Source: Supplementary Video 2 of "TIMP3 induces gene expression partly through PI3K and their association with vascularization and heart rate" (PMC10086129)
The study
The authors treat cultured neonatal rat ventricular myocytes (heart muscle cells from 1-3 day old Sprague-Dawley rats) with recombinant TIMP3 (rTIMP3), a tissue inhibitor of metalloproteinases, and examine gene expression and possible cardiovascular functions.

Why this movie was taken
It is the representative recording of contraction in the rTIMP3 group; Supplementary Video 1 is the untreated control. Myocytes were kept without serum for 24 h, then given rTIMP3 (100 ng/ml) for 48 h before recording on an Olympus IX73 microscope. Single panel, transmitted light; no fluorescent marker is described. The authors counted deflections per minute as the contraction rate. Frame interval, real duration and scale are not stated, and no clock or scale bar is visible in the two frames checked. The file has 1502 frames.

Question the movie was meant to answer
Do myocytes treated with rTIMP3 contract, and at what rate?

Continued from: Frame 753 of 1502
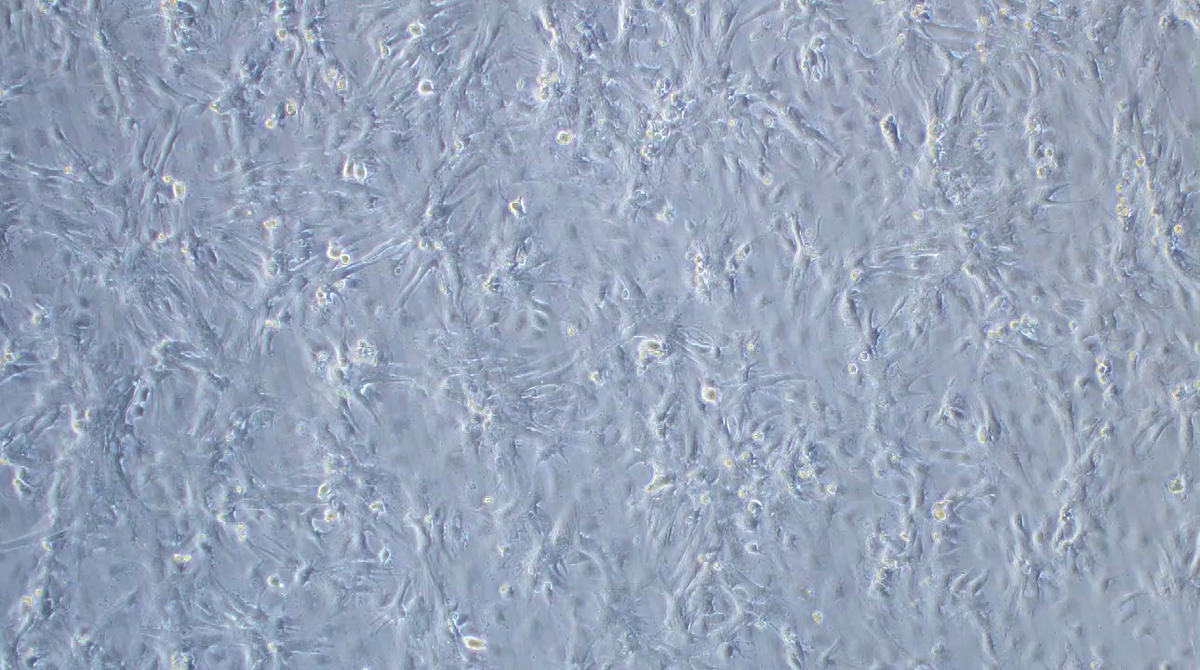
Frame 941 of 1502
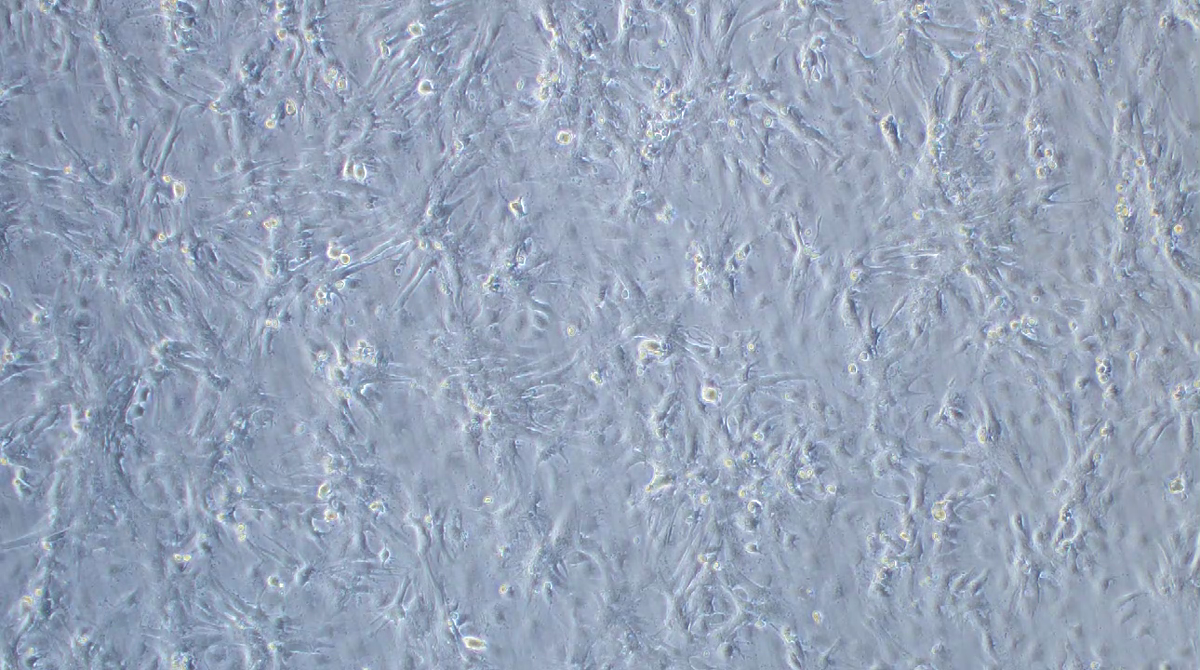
Many myocytes keep their own time through this longer stretch, which holds about 40 contractions at some 29 places. The arched strand shortens three times, around frames 772, 841 and 901. The star-shaped knot contracts around 799, 853 and 910. The cell beside the large rounded body and a branched cell below it both peak around frame 814, the first visibly drawing its bright edge inward before recoiling; the forked cell follows around 829.

The pair that peak together had been separated by several tens of frames in earlier cycles, with periods of about 138 and 146 frames. Their meeting here is more likely coincidence than capture. Each cell returns to its resting shape, so calcium is being cleared between beats and there is no progressive contracture. The sheet shows many rates at once, from one contraction every 45 frames or so to only one or two in the whole stretch.

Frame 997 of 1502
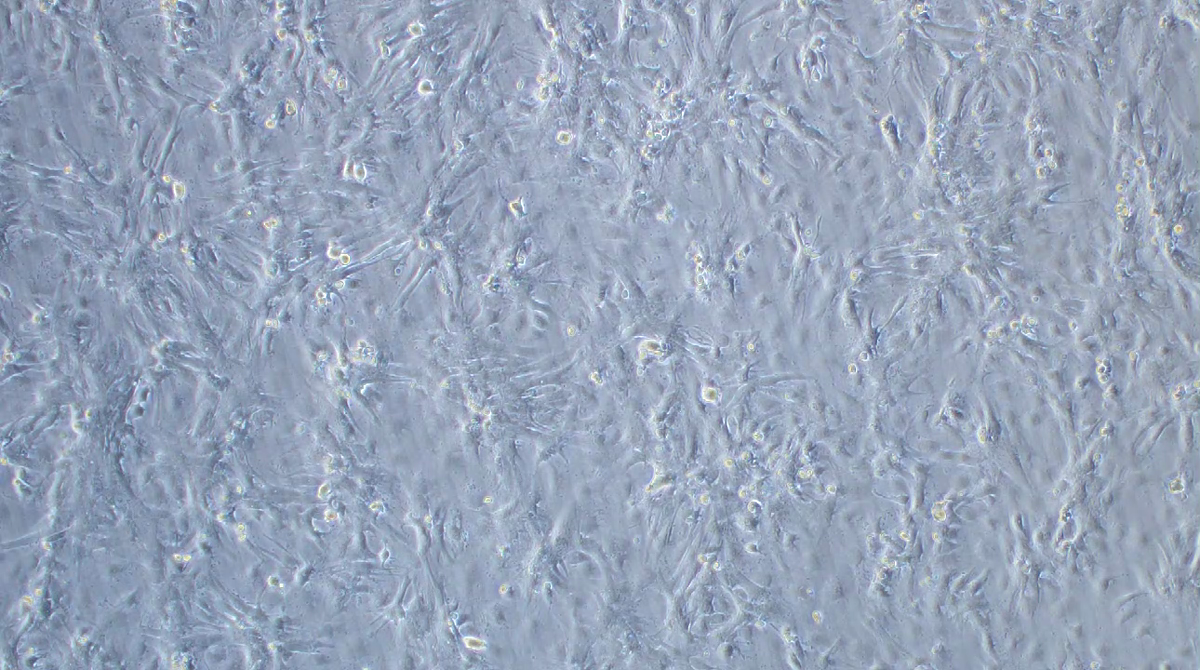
The arched strand beside the two dark-centred gaps contracts once here, around frame 961, with a small inward pull that recoils. The star-shaped knot, the dark-bodied cell below the parallel pair, the cell beside the large rounded body and several others also shorten between about frames 949 and 961. About seventeen contractions occur at sixteen places, and ten or so fall in that narrow window.

This crowding looks like the start of coordination, but with dozens of unequal rhythms a cluster of this size can arise by chance. The active places are scattered across the sheet with still cells between them, and several peak in no spatial order, so I would not call it a propagated beat. The gaps along the strand keep almost the same shape, which suggests that the strand's force is borne largely by its attachments. The smoother look of the flat cells is a compression effect, not relaxation.

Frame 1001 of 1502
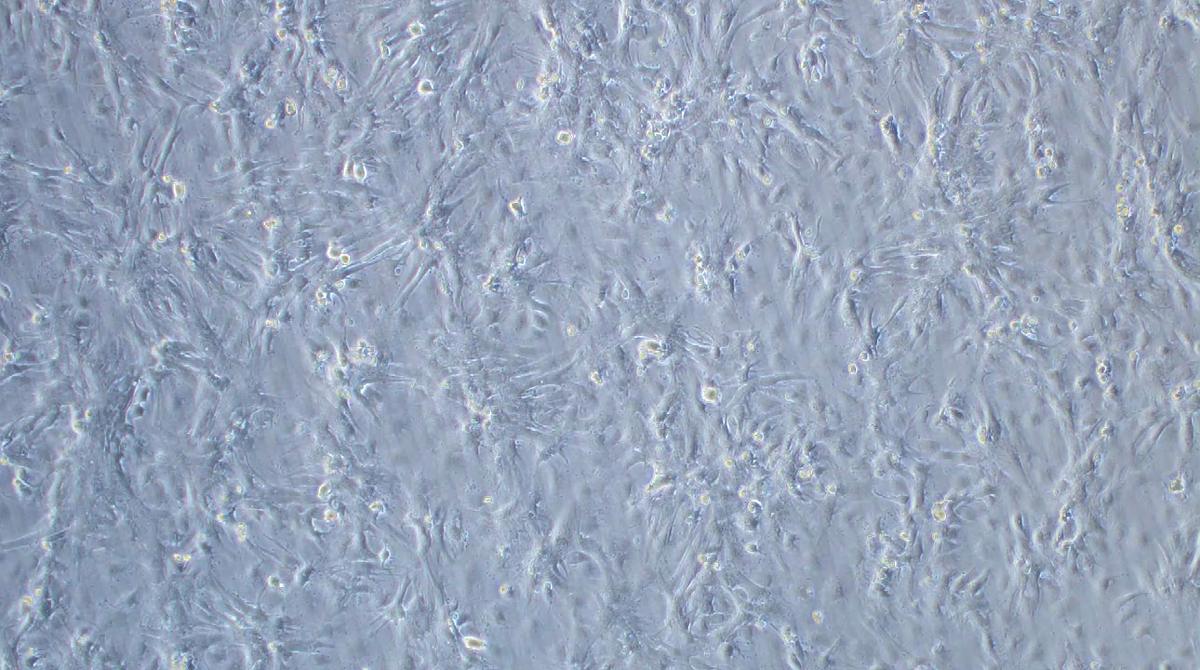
The star-shaped knot is shortening during this very short step, close to the peak of a contraction that began a few frames earlier. It comes about 45 frames after its previous beat, which fits its usual rhythm. The movement is slight, so the rounded bodies along its long cells are hardly displaced. A cell near the chain of rounded bodies on the far side of the sheet and another near the opposite edge are releasing from their own contractions.

Shortening at the knot during release elsewhere means that these groups are not sharing one action potential. The thin cells between the knot and nearby clusters are not visibly stretched, probably because the pull is shared among several anchored cells and fades within about a cell length. The sharper texture over cells and flat areas alike is an image refresh. The step catches part of a cycle, so it gives no rate by itself.

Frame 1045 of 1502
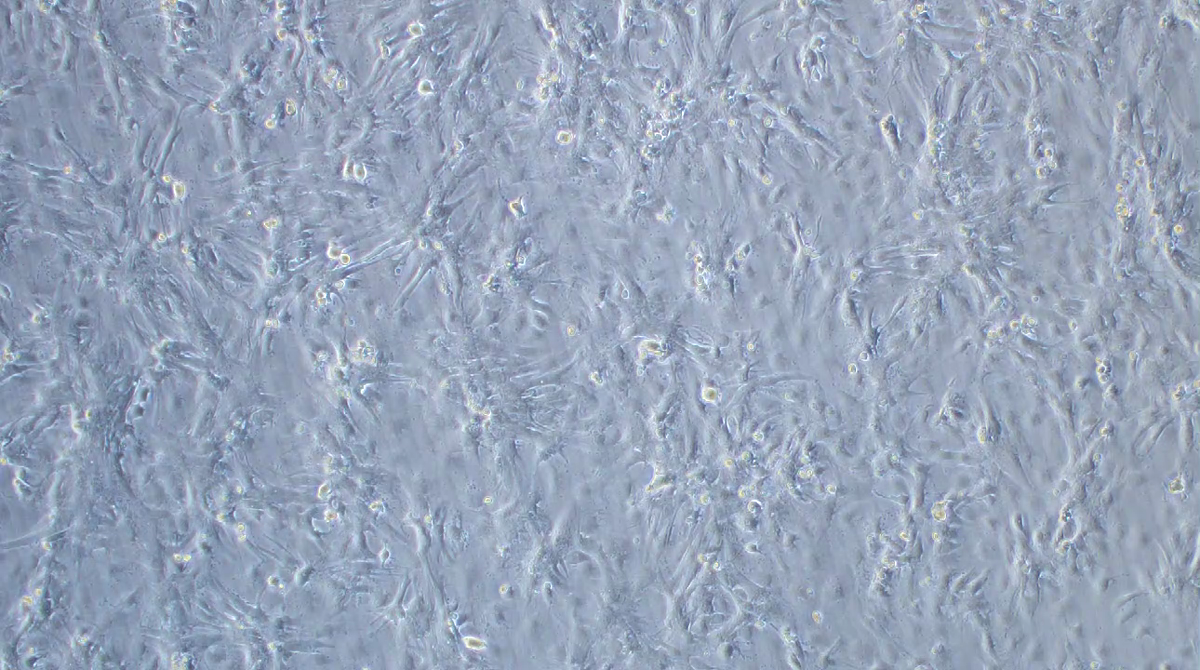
Beating is sparse in this interval but does not stop: nine places contract once each. The star-shaped knot finishes its contraction around frame 1003. The arched strand shortens around 1021, a cell cluster below it around 1030, and the cell next to the ring-shaped body around 1042. The knot's next beat, due near the end of the interval, is hardly visible.

The weak beat suggests that the strength of contraction varies as well as its timing, perhaps because less calcium was released or fewer cells of the knot took part; neither can be seen directly. The arched strand and the cluster below it contract about ten frames apart, yet they do so in no fixed order at other times, so this is not evidence that one drives the other. Cells between the active places stay at rest and at their usual length, and the layer remains attached.

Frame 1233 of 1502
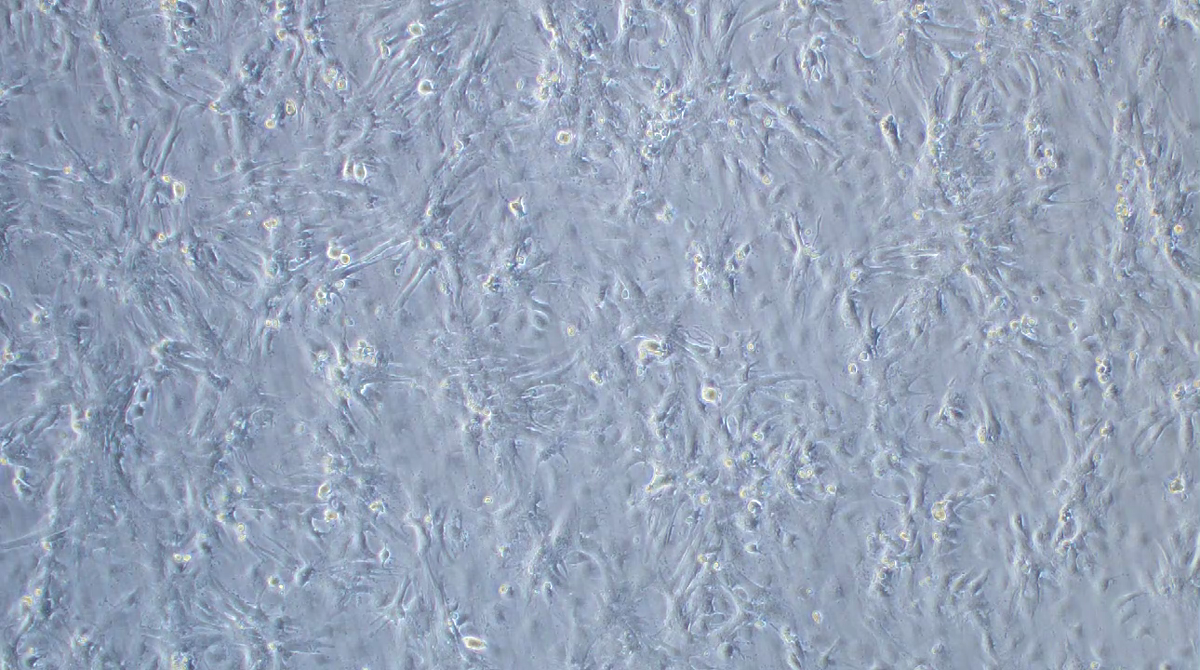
The sheet keeps up about 39 local contractions at some 27 places over this longer stretch. The star-shaped knot returns with a strong contraction around frame 1090 and then beats around 1138, 1186 and 1231. The arched strand contracts three times, around 1078, 1147 and 1213, and the cell next to the ring-shaped body five times. A cell near the chain of rounded bodies contracts around 1075 and 1183, close to the interval of about 100 frames that it has kept through most of the movie.

The knot's stronger beat follows a weak one, which could reflect extra calcium loaded into the sarcoplasmic reticulum during the longer effective pause; that is a guess, since calcium is not imaged. The stable periods at separate places show lasting, independent pacemakers rather than random twitches. The cells recoil fully each time, and I see neither creep nor detachment.

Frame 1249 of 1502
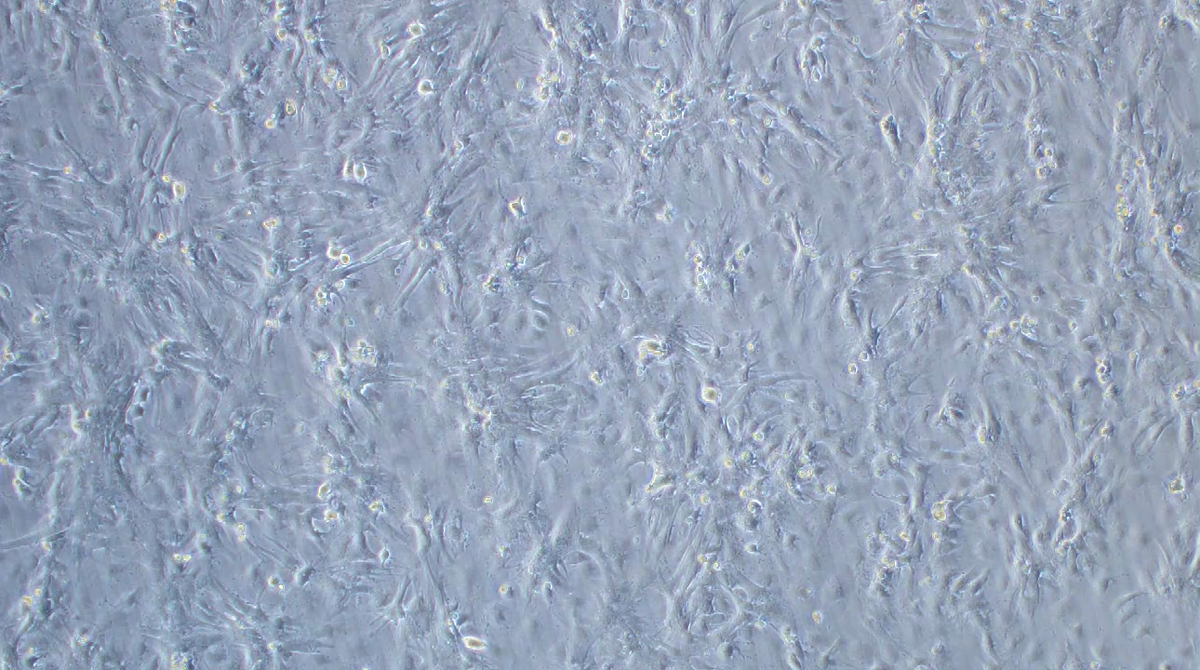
Six places contract in this short interval, although the cells beside the arched strand are between beats. The cell beside the large rounded body reaches its shortest around frame 1240, about 130 frames after its previous contraction, and a curved spindle cell farther off follows around 1246. The star-shaped knot is relaxing after its beat near the end of the last interval.

Stillness around the parallel pair of long cells and the two dark-centred gaps is therefore local diastole and not a quiet sheet. In those cells calcium is presumably low and most cross-bridges are detached, while the active cells elsewhere are shortened by a fraction of a cell width. With so few new images here, only part of each contraction can be followed, but peaks and relaxation at different places within the same short span again argue for separate rhythms.

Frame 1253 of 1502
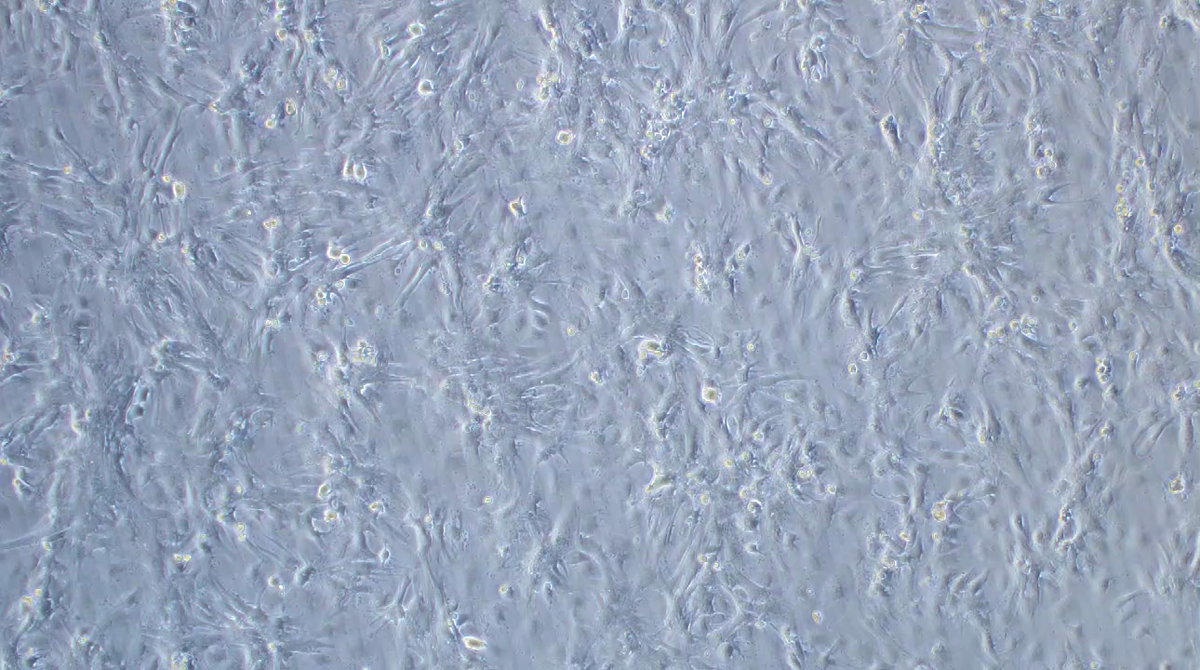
The star-shaped knot is between contractions in this very short step, but other myocytes are not at rest. The cell beside the large rounded body is lengthening after its recent peak, and the curved spindle cell is just past its own. Two further cells, near rounded-body clusters elsewhere in the sheet, are close to their shortest.

The knot's resting shape therefore belongs to its own diastole, about 20 frames after its last beat and shorter than its usual cycle. The active cells overlap only because their contractions each last a good part of a second cell's resting period, not because one wave has reached them all. The texture change over cells and flat areas alike is an image refresh and reports nothing about myofibrils. The step shows phases of several local cycles and cannot be used to count a rate.

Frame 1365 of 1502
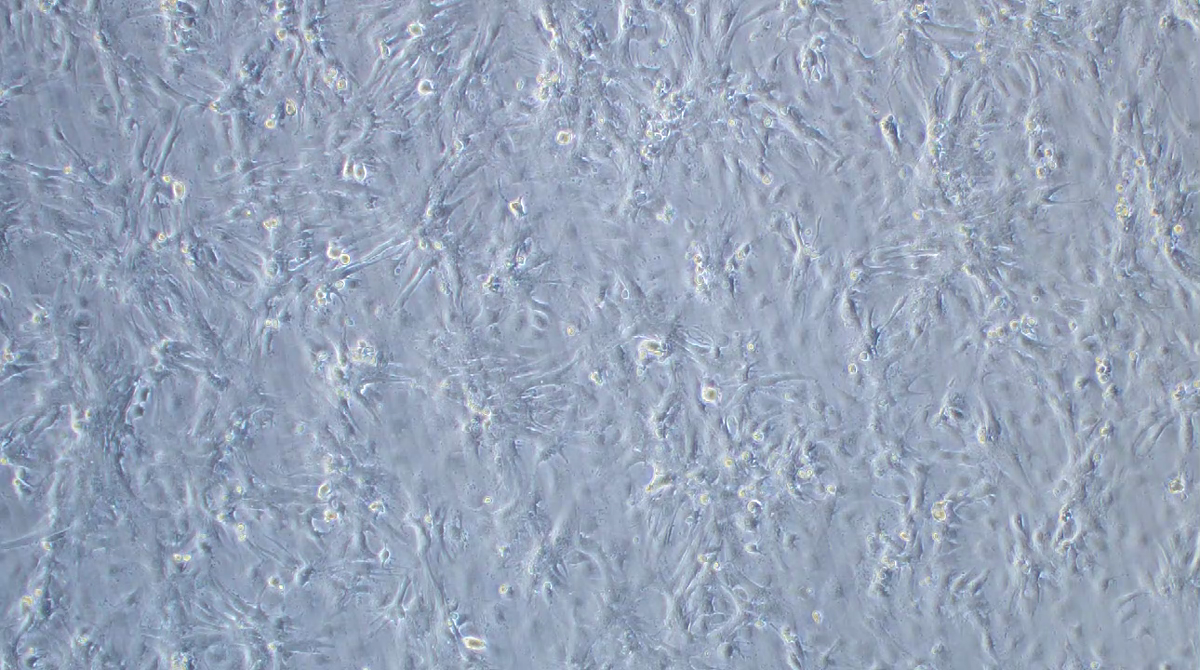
Myocytes around the arched strand are beating in this interval. The strand shortens twice, around frames 1288 and 1348, and the dark-bodied cell among the fanning cells below the parallel pair contracts around 1267. The pulls are slight and reversible, so the rounded bodies at the base of the parallel pair and the two dark-centred gaps are barely carried along. About 25 contractions occur at 21 places across the sheet, including two at the star-shaped knot, around 1273 and 1318.

The strand keeps its period of roughly 60 frames and the knot its period of just under 50, although cells run between them. This persistent difference is the clearest sign that neither paces the other. If electrical coupling were strong, one would be expected to settle on the rhythm of the other. The layer stays anchored and relaxes fully between twitches, with no sustained contracture.

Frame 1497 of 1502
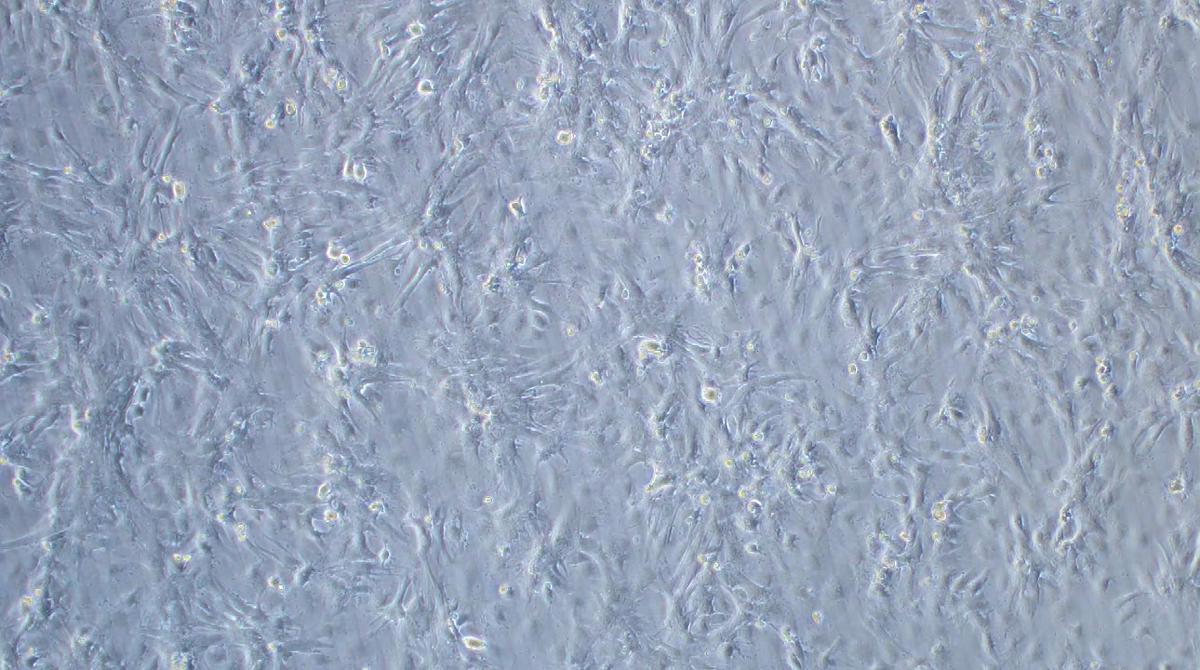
One group of myocytes now contracts together, the only regional beat of the recording. Between about frames 1415 and 1475 some fourteen places on the side of the sheet away from the arched strand, around the chain and columns of rounded bodies, shorten and release almost together. A cell that has twitched on its own before moves first, half shortened near frame 1417; most of the others follow around 1423 to 1438, and all have relaxed by about 1475.

Several of these cells had not visibly contracted before. They were therefore excitable but unpaced, and probably received current through gap junctions when that leading cell, or a pacemaker outside the field, managed to drive its neighbours. With only one event, the source and direction remain uncertain. At its peak only about one part in twenty of the field moves, and the opposite side keeps its separate rhythms, including the star-shaped knot and the arched strand. Conduction is thus possible in part of the sheet but usually fails to recruit it, and one count of deflections cannot describe all its cells.

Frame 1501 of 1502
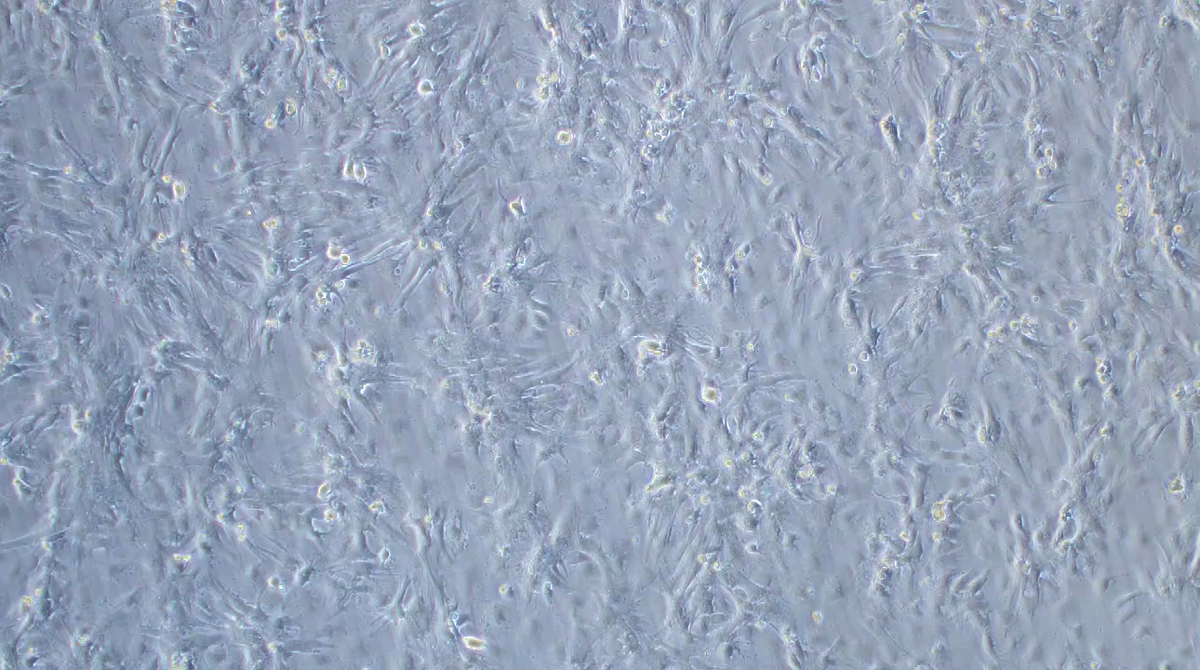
The movie ends with cells still in different phases. The star-shaped knot and the cell next to the ring-shaped body are near the peak of a contraction or just past it, and the curved spindle cell is lengthening after its own. The cells around the arched strand and the two dark-centred gaps are at rest. The last image is refreshed over cells and flat areas alike, so the final phase of these twitches cannot be followed through it.

The regional beat of the last interval has left no lasting effect: the cells that joined it have relaxed and returned to their usual positions, while the local rhythms elsewhere carry on. That fits excitation that briefly spread and then failed to spread again, rather than a sheet now converted to one shared beat. The treated layer ends attached, relaxing fully and contracting in separate small groups. The step is too short to give a rate.

